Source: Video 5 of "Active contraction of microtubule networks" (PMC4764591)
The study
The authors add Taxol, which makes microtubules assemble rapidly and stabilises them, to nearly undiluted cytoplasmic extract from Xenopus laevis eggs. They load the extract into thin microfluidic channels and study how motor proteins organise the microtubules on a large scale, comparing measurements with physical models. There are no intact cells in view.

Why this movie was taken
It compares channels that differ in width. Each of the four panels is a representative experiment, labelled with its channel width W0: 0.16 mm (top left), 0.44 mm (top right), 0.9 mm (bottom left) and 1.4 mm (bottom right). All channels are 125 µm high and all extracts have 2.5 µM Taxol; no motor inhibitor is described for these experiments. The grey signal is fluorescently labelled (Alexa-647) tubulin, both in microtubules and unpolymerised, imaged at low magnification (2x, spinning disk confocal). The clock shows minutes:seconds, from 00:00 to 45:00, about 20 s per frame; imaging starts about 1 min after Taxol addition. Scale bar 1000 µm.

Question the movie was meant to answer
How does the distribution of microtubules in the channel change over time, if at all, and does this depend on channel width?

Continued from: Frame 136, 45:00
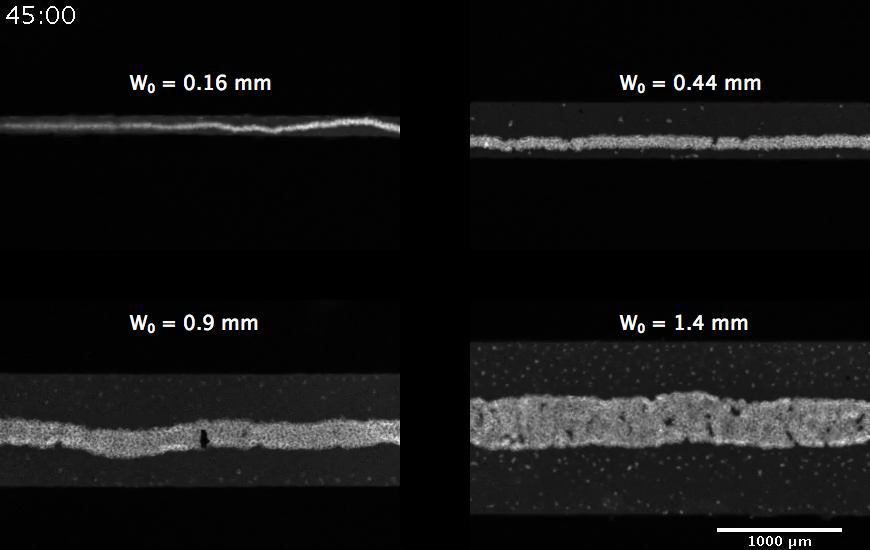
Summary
Taxol-stabilised microtubules in egg cytoplasm form a linked network that pulls itself together, most likely through motors. This movie does not identify the motor; inhibitor tests in this extract system attribute most of the contractile stress to dynein (PMC4764552). At 00:00 tubulin fills each channel evenly. The network detaches from the walls by about 00:40 (0.44 and 0.9 mm) to 01:20 (1.4 mm), and by 02:20 every network draws toward the midline and brightens, leaving dim cytosol, probably mostly unpolymerised tubulin. Around 03:20 inward speed falls steadily from edge to midline, edge speed rises with channel width, and fractional shortening is similar, so contraction occurs throughout the network. It slows from 04:40. From about 14:40 at 0.9 mm and 18:00 at 0.16 mm the networks also shorten along their length, probably after tearing or release outside the field. From 27:00 widths hold near a fifth to a quarter of each measurable channel; the narrowest and 0.9 mm networks bend, and the 1.4 mm network spreads slightly after about 33:00 while its voids close. The plateau probably reflects motor-driven gathering balanced by crowding, although ageing motors could contribute.

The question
The microtubules go from an even, wall-to-wall distribution to a dense band along the channel. Width affects the start, edge speed and absolute distance moved, but has little effect on the final fraction: roughly 21–28% at 0.44, 0.9 and 1.4 mm (32:40, 45:00). Redistribution is answered clearly by comparing 00:00 with 04:40 and 15:40. Width dependence is answered partly: 02:20 and 03:20 show faster edges in wider channels and a later start at 1.4 mm, and 04:40–10:00 show convergence. There is one experiment per width, the 0.16 mm cord is too thin to measure, and density in depth is unseen. The mechanism is not tested, because no motor is inhibited here.

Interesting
1. The 0.9 mm network abruptly slides at up to 5 µm/s from about 14:40, and the 0.16 mm cord stops and reverses near 18:00–18:20; afterwards one end moves faster than the other, so both shorten lengthwise. A tear or release outside the field is likely but unseen; another channel of this study shows a tear. At 0.44 mm a notch nearly severs the network by 21:20. Sure of the motion, moderately sure of the cause. Imaging whole channels and cutting networks with a laser would test it.

2. Late bending, at 0.16 mm (27:00–38:20) and 0.9 mm (27:00–45:00), follows or accompanies this shortening and occurs with little or no widening at 0.9 mm. Buckling under lengthwise compression is plausible; weak flow, shown by drifting specks at 1.4 mm, could also act. Tracer beads in sealed channels, with bleached marks on the network, would separate flow from strain.

3. Voids at 1.4 mm open until about 27:00, then lose about half their total area by 45:00 while the network widens by some 7%. Tension may first break weak links, then relax. Sure of the change, unsure of the cause. Late motor inhibition or added ATP would test whether weakening motors allow the spreading.

4. Specks multiply in the cytosol outside the networks, most at 1.4 mm, until roughly 21:20–27:00, then brighten as their number falls, and creep slowly toward the network. They may be new microtubule clusters that grow or merge; aggregates are possible. High-magnification imaging with a minus-end marker, and dynein inhibition, would test this.

